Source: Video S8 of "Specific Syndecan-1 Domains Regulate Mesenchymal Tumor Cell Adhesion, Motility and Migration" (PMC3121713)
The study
The authors stably transfect two human tumor cell lines, B6FS fibrosarcoma and STAV-AB malignant mesothelioma, with full-length syndecan-1 or truncated variants, all fused to EGFP, and test adhesion, chemotaxis, random movement and wound closure. EGFP alone is the control.

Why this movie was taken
It is one of ten random movement movies, one per transfectant. This one is STAV-AB cells carrying 77/EGFP, which lacks the whole extracellular domain of syndecan-1. Cells were seeded in a glass-bottom 12-well plate and kept at 37°C for 6 h, then filmed under normal culture conditions with a 10× dry objective on an inverted microscope. Single panel, greyscale; it appears to be transmitted light, with no fluorescence colour shown. One image every 15 min over 16 h (the paper says 65 images; this file has 64). No clock or scale bar is visible in the frames supplied. In the assay, 20 cells per line were tracked for total distance and final displacement.

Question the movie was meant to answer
How do individual cells with this construct move over time, and how far do they end up from where they started?

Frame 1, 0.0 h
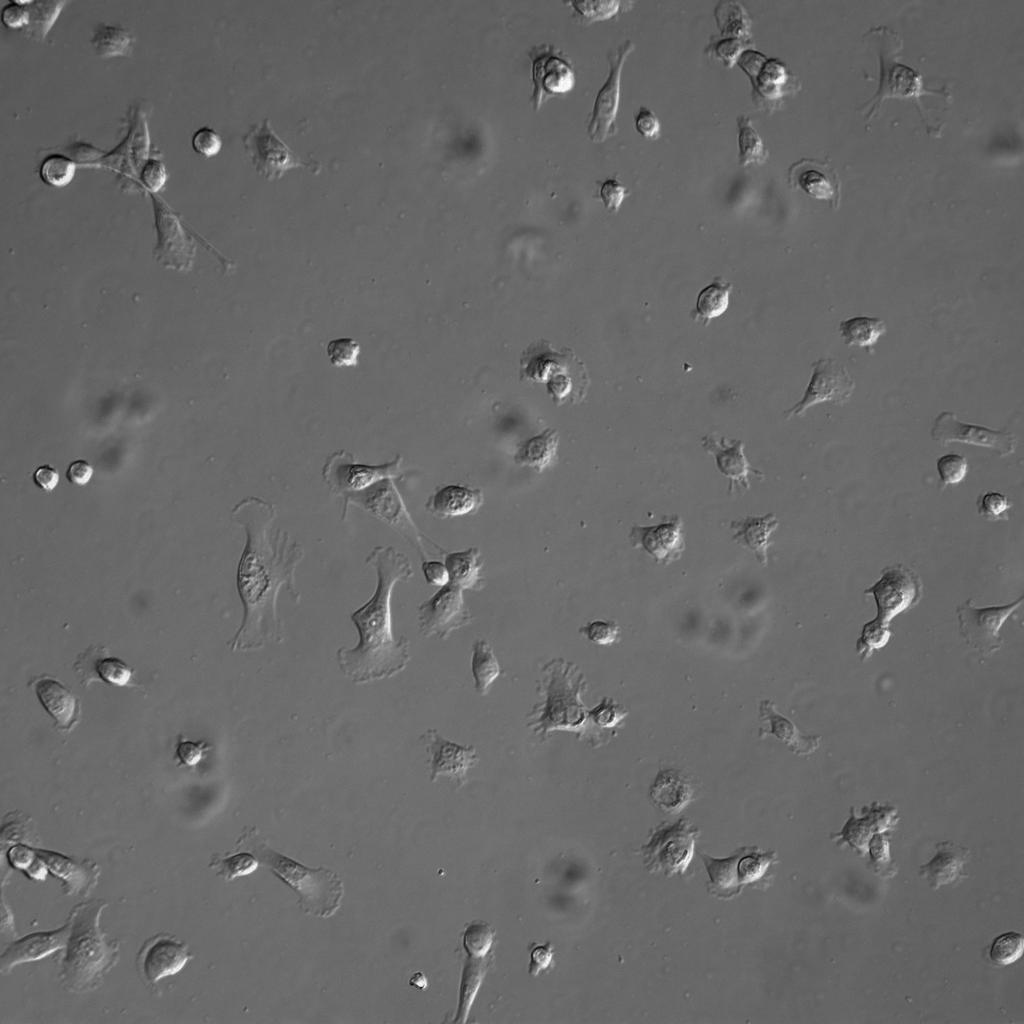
These are human mesothelioma cells crawling singly on glass, each normally moving by pushing out an actin-driven lamellipodium, anchoring it through adhesions, contracting, and peeling its rear away. In other work, syndecan-1 helps tune this cycle: heparan sulfate chains on its ectodomain bind matrix and growth factors, while its transmembrane and short cytoplasmic segments support self-association and links to the cytoskeleton. The 77/EGFP construct lacks the ectodomain, so the movie probes movement in cells expressing only the membrane-anchored remainder, probably alongside any endogenous syndecan-1. No gradient is imposed, so each cell must choose and keep its own direction. Transmitted light shows shape but not the fusion protein's level or location.

About 6 h after seeding, the population is attached to very different degrees. Some cells are still rounded and refractile, probably weakly attached, though some could be mitotic or dying. Many are partly spread, with short spiky or ruffled margins all round and no clear front. A few are flat and elongated; in the close-up, two have broad lamellae at opposite ends, as if competing fronts were pulling against each other. Several cells touch, or are joined by thin processes that may be retraction fibres. Speed and persistence cannot be judged yet.

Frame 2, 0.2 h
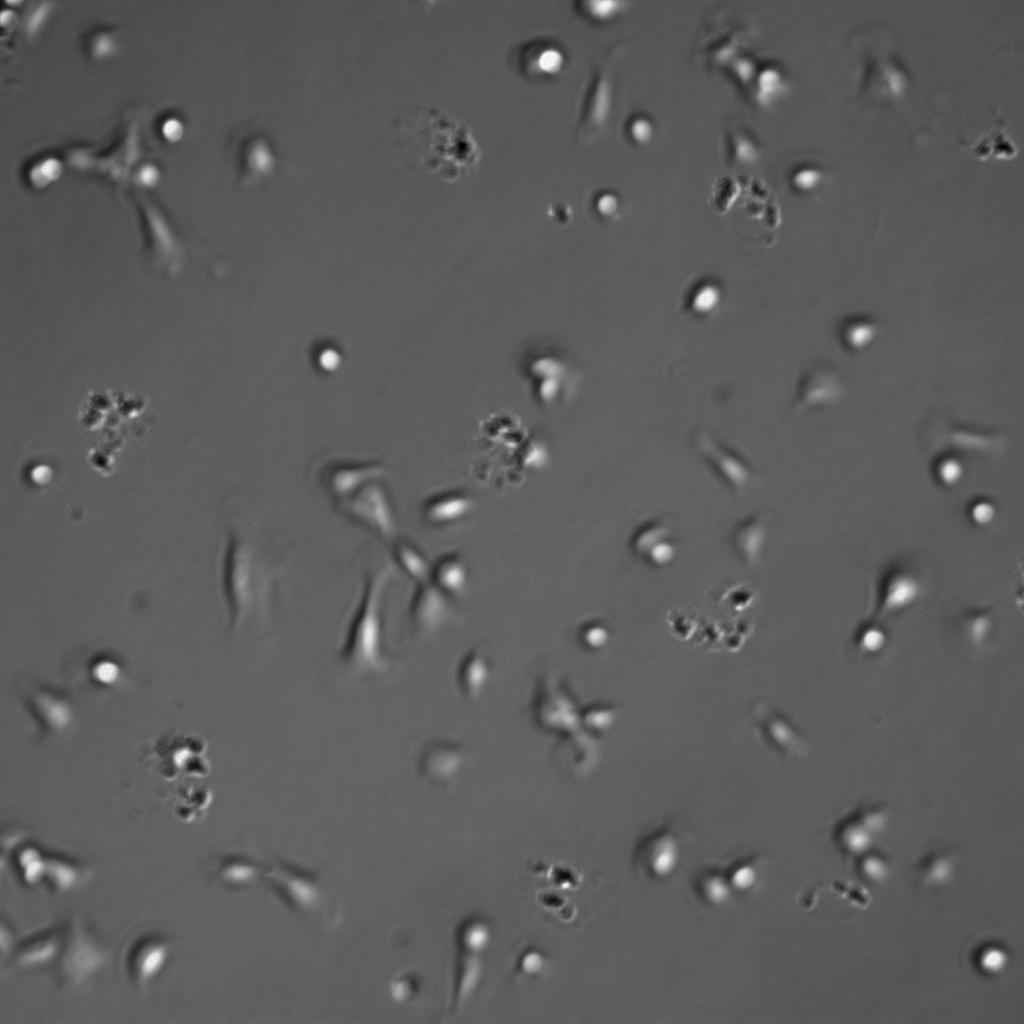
Over the first 15 minutes most cells stay close to where they were, while the less firmly attached ones shift most. Focus has moved away from the cells, so their smooth, bright outlines and missing lamellae do not show that the population rounded up or withdrew its protrusions.

One rounded cell near the upper-left cluster has shifted by about its own diameter, and one of two neighbouring round cells at the left is gone from its place. Passive drift or detachment explains this better than crawling, so such moves should not count as motility. In the close-up, the small cell joined by thin processes to its neighbours now lies elongated along that link, possibly pulled by tension or crawling along it. A spiky cell to its right also looks more elongated, perhaps starting to polarise. A round cell touching the upper-left cluster now looks two-lobed, possibly dividing, though an overlapping neighbour is equally plausible.

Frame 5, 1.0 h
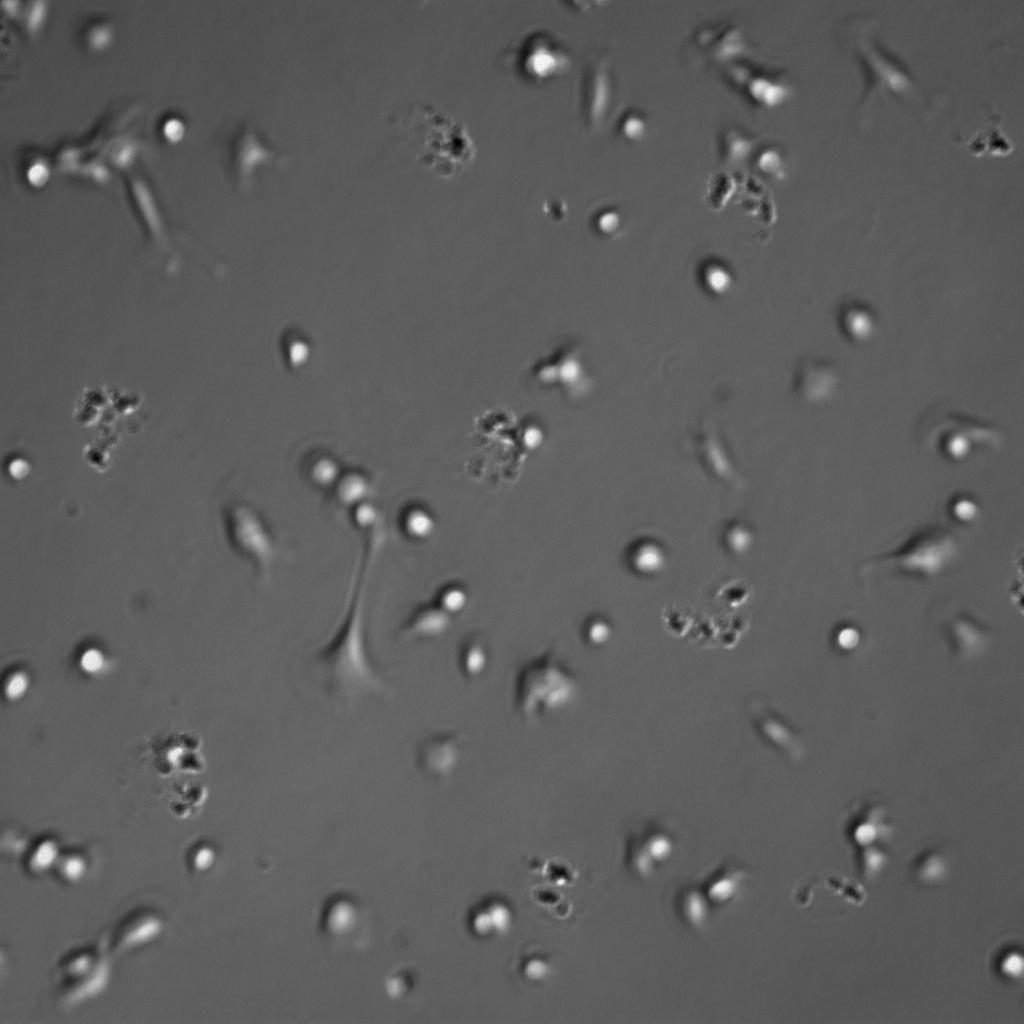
Cells joined by stretched processes now pull apart: actomyosin tension has probably overcome their grip on a neighbour or the glass, letting the bodies recoil. Focus looks steady over this interval, so the rounding is probably real. In the central chain, the small linking cell stays stretched until 0.5 h; by 0.8 h it has parted from the lower cell and rounded up against the upper pair, which also contracts. This favours tension along the link. A joined pair near the lower left likewise separates into two rounded cells within one 15-minute step. Such jumps add distance without sustained crawling.

The elongated cell below the chain instead advances a broad fan away from a long, thin rear that remains attached, so its front is outpacing tail release. At the right, another cell leaves its round neighbour and becomes polarised, trailing a thin process.

The two-lobed cell at the upper-left cluster did not settle into two clear daughters, making overlap likelier than division.

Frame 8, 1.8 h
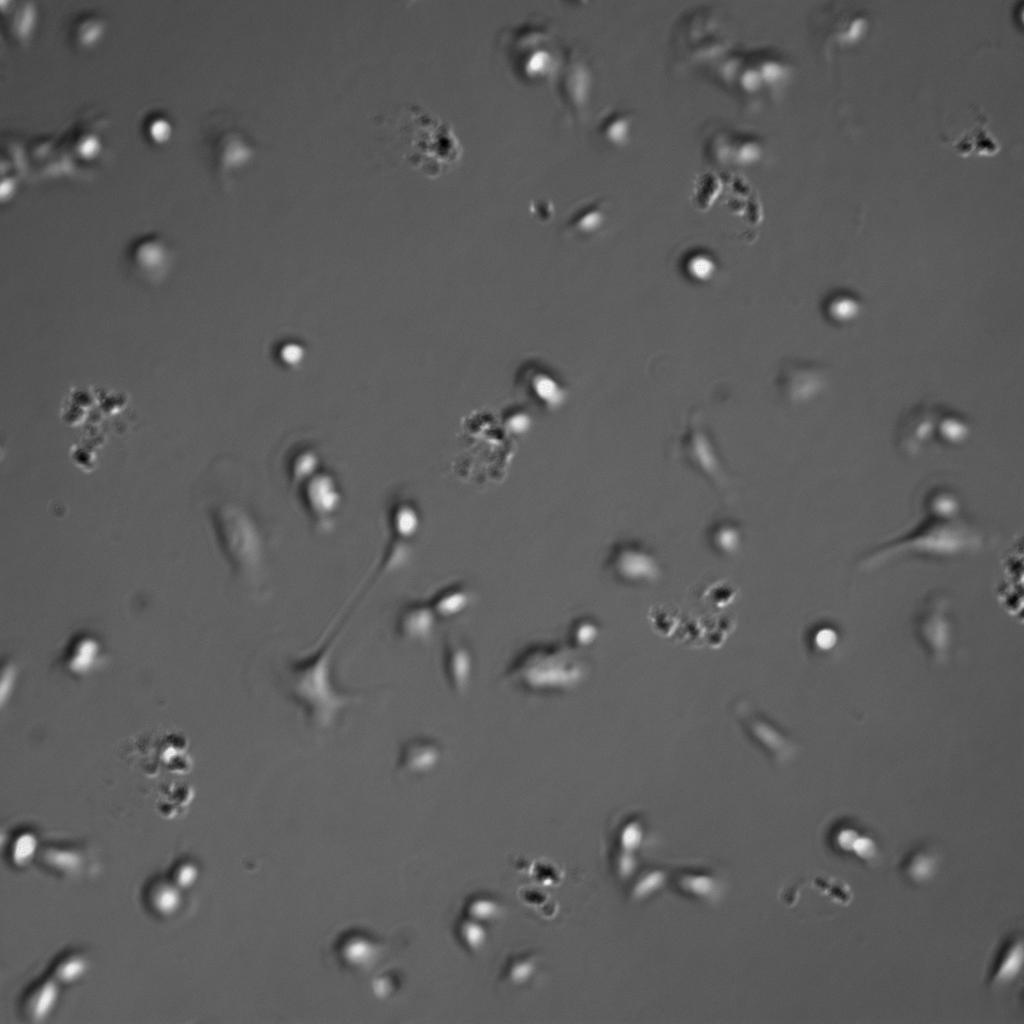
Tension and adhesion now compete across single cells. The elongated central cell keeps pulling its broad end away, but its tail has lost contact with the small chain cell and swung to the neighbouring round cell. By 1.8 h the tail is thinner and ends in a small fan there. I would revise the earlier "rear" reading: this end probably re-anchors, though the fan could belong to the round cell. The main front has narrowed into spikes, and its net advance is small. The small chain cell presses into the contracted upper pair, making a tight group of three.

Below the upper-left cluster, an elongated cell loses its link between 1.2 and 1.5 h and rounds up toward its far end, while the cluster draws the other way, as expected of recoil.

Several refractile cells elongate or flatten, supporting weak attachment rather than death for them. At the right, the tailed cell keeps going: it leaves its first round neighbour well behind and comes up against a different one, while its tail tip stays put. Its departure is therefore lasting, with the front outrunning tail release. The whole field also drifts, which would inflate uncorrected tracks.

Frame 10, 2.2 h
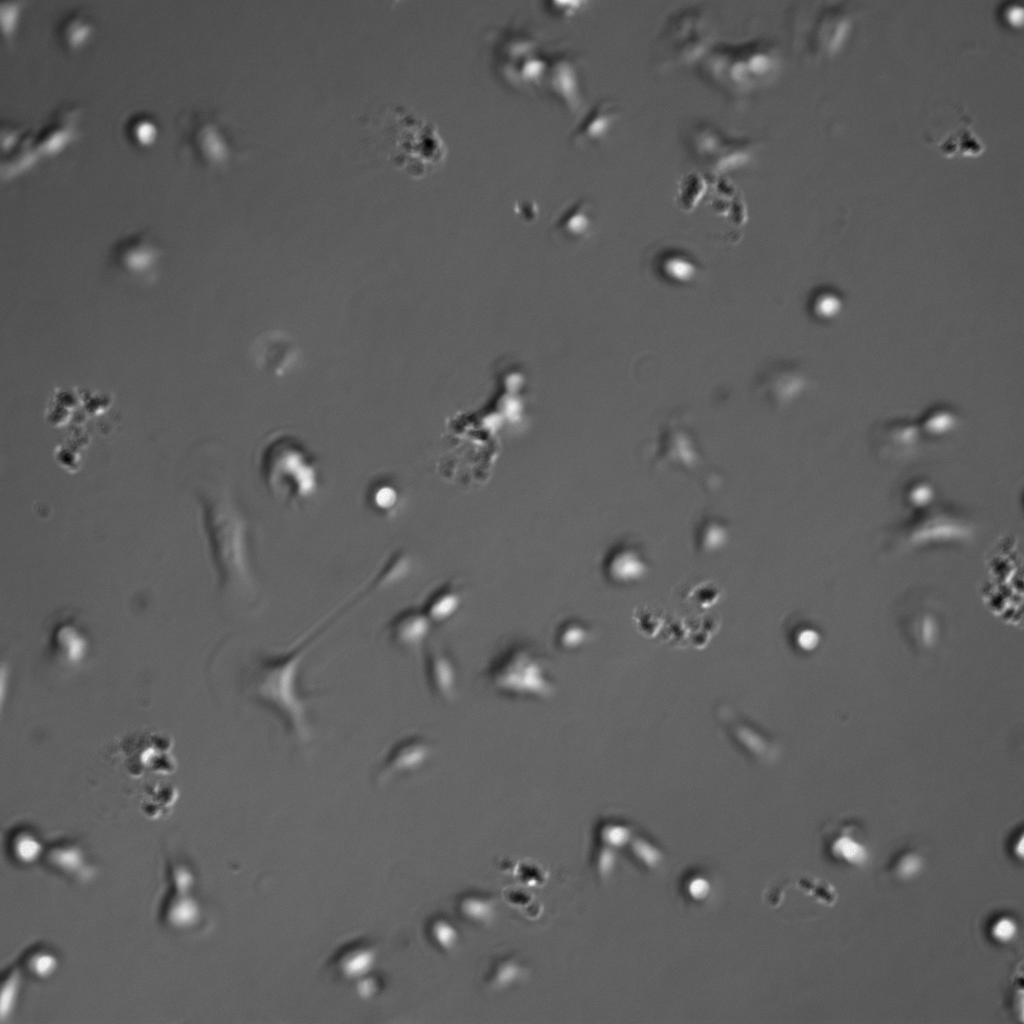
Adhesion release and renewed spreading now run side by side. The elongated central cell has let go of the round neighbour: by 2.2 h the two are separate, yet the small fan stays on the tail's end. The fan therefore belongs to this cell, supporting re-anchoring. Its body keeps pulling away, lengthening the cell, and a faint arc beside it suggests a very thin lamella. With both ends gripping, it gains length more than net displacement.

At the right, the tailed cell loses its long process between 2.0 and 2.2 h, probably by adhesion failure and contraction. Its body barely shifts and stays against its neighbour. In the lower-centre group, one cell parts from its partners by 2.0 h and rounds up, again fitting recoil.

Conversely, a bright round cell above the central pair becomes irregular, then pale and flat within 30 minutes. Rapid spreading is likely, though lysis cannot be excluded until it moves. Debris shifts leftward with the cells, so drift continues.

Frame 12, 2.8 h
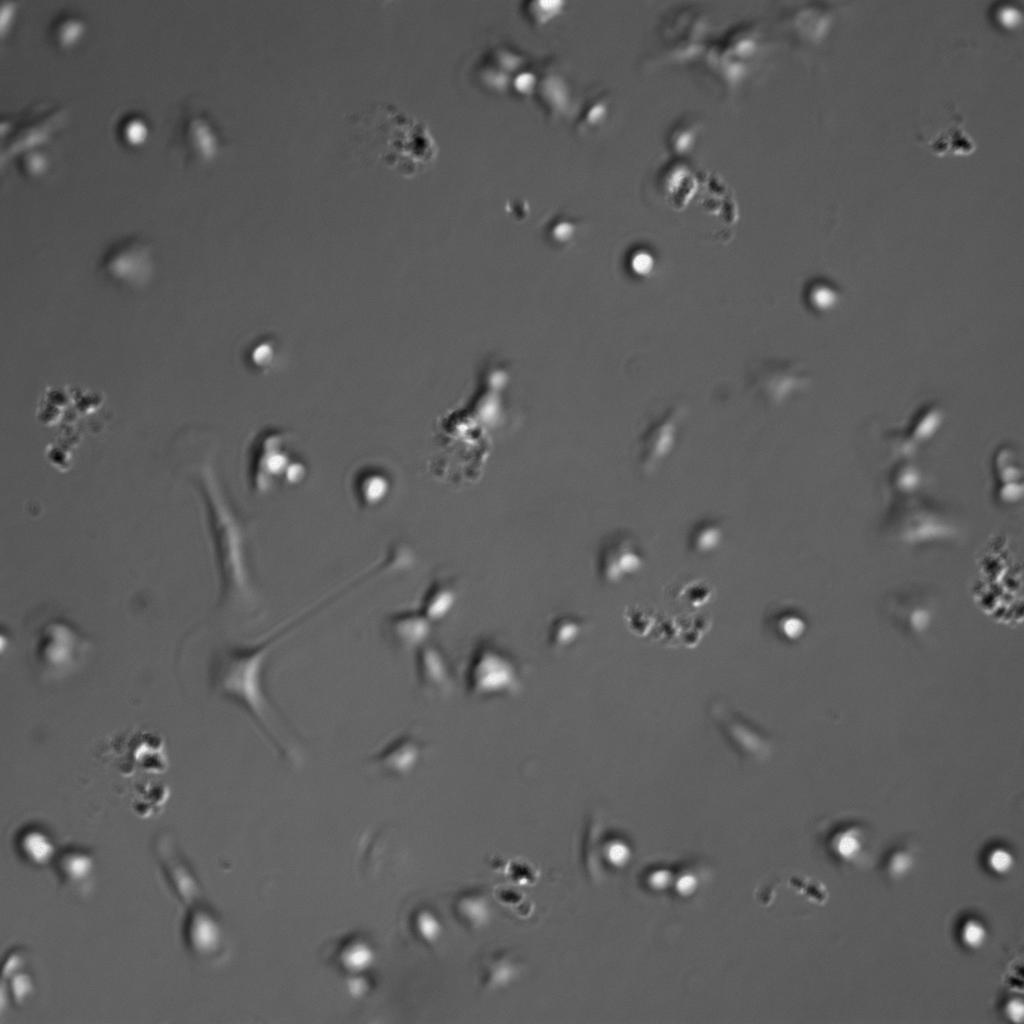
Spreading proves reversible here. The cell above the central pair that went pale and flat is compact and refractile again by 2.5 h and stays so. This argues against the lysis considered earlier and suggests that its new adhesions failed to hold against contraction.

The elongated central cell still grips at both ends. Its fan-tipped process thins as the body pulls farther away, beyond the field's drift, while a second process lengthens from the body's lower side. Its neighbour beyond the body also stretches and spreads a faint lamella at one end, so two well-attached cells are extending with little whole-cell translocation.

In the lower-centre group, one arm disappears by 2.5 h and a round cell sits against the outlying neighbour: probably the same cell, released and recoiled or drifted there. Its former partners become one round body beside a thin, flat one.

The contracted central trio, the former chain pair with the small linking cell pressed into it, passes through a crescent shape and resolves into bright lobes. Three overlapping cells are enough to explain these lobes, so neither blebbing nor division is needed.

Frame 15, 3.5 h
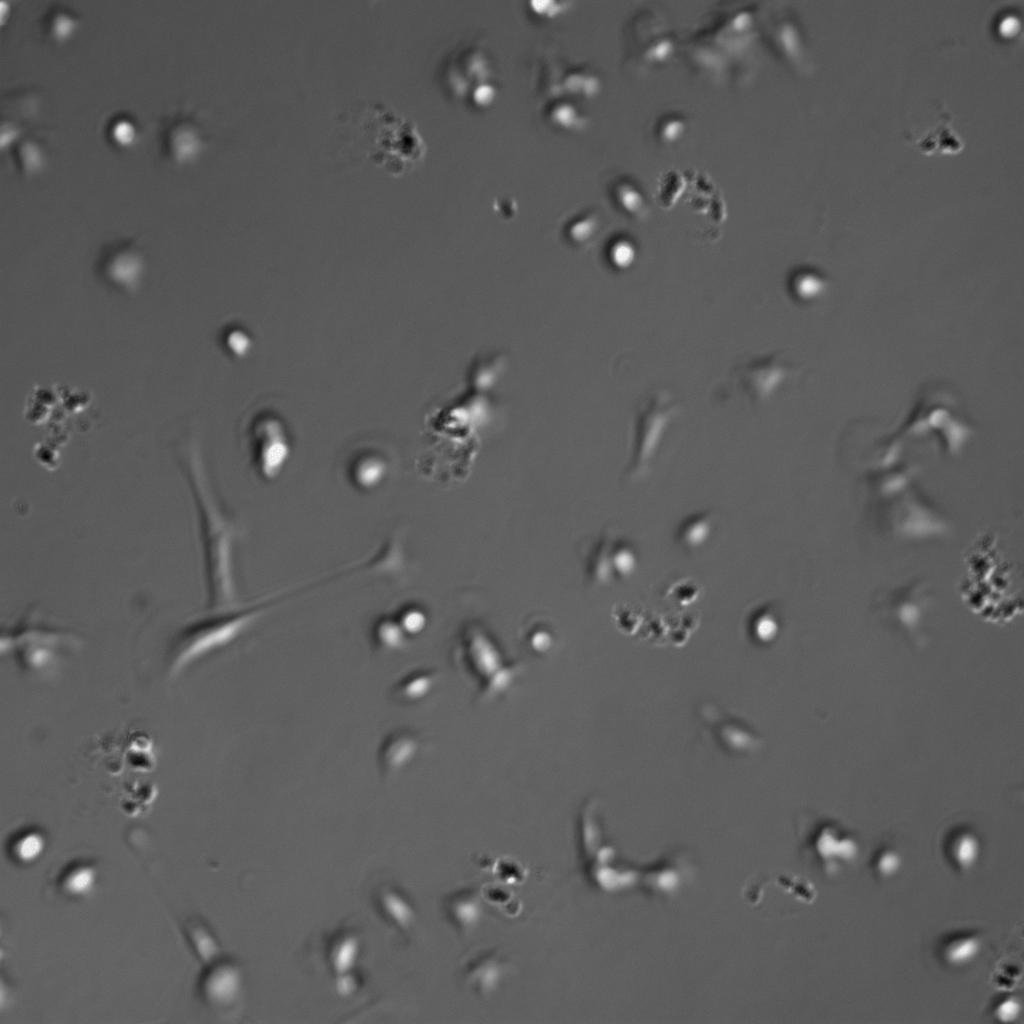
The elongated central cell now resolves its competing ends. Its lower process thins until 3.2 h and is gone by 3.5 h, while the body swings into line with the fan-tipped process and tapers the opposite way. Adhesion there probably failed, so tension reorganised the cell from three-pronged to bipolar. The fan holds its place apart from the drift, confirming a firm anchor.

The lower-left pair gives better evidence of sustained translocation. Its two bodies move steadily downward, across the drift, as the upper cell draws out a long thread whose small tip stays nearly in place: forward movement outpaces tail release. The lower round cell may be leading or being carried.

Contacts turn over too. The three-cell cluster beside the fan splits between 3.0 and 3.2 h and rounds up, while the lower-centre cells link into a chain. At the right, incoming round cells probably join the tailed cell and spread.

The lobed trio above the fan pulls together into one compact mass, as contracting cells stacked on one another would; it can no longer be followed as separate tracks.

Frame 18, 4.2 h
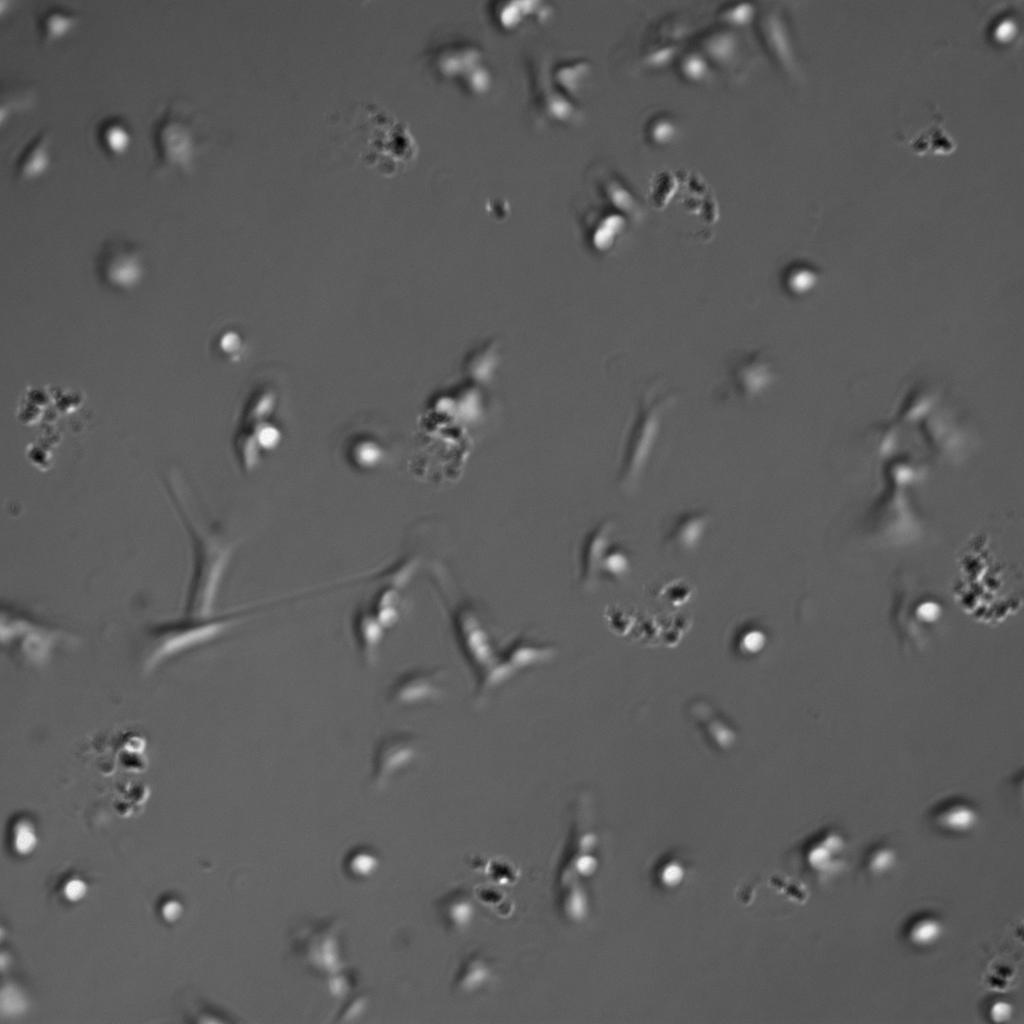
The cells now rebuild contacts around the elongated central cell's anchor, suggesting that recent release left them able to respread. Its fan reaches forward and faintly broadens while the body moves slightly the other way, so the cell keeps lengthening with little net displacement. The round pair beside it becomes a three-lobed chain that meets the fan by 4.0 h, and the spindle-shaped cell nearby grows a slender process that almost reaches it by 4.2 h. Chance meeting, tension-guided growth or a local cue could each explain this convergence. The spindle cell's round neighbour joins its lower end and elongates, probably by spreading.

Elsewhere contacts fail: the lower-centre chain loses its outer cell after 4.0 h, and that cell rounds up. The lower-left pair also breaks. Between 4.0 and 4.2 h its long thread disappears, and a small round cell appears partway back along the thread's line. It is probably the upper member, torn from its partner and recoiling toward its still-anchored tail tip, so about an hour of advance is being undone. The lower member is no longer in view.

The compact trio opens into a bright round body beside two elongated ones, accounting for its three cells.

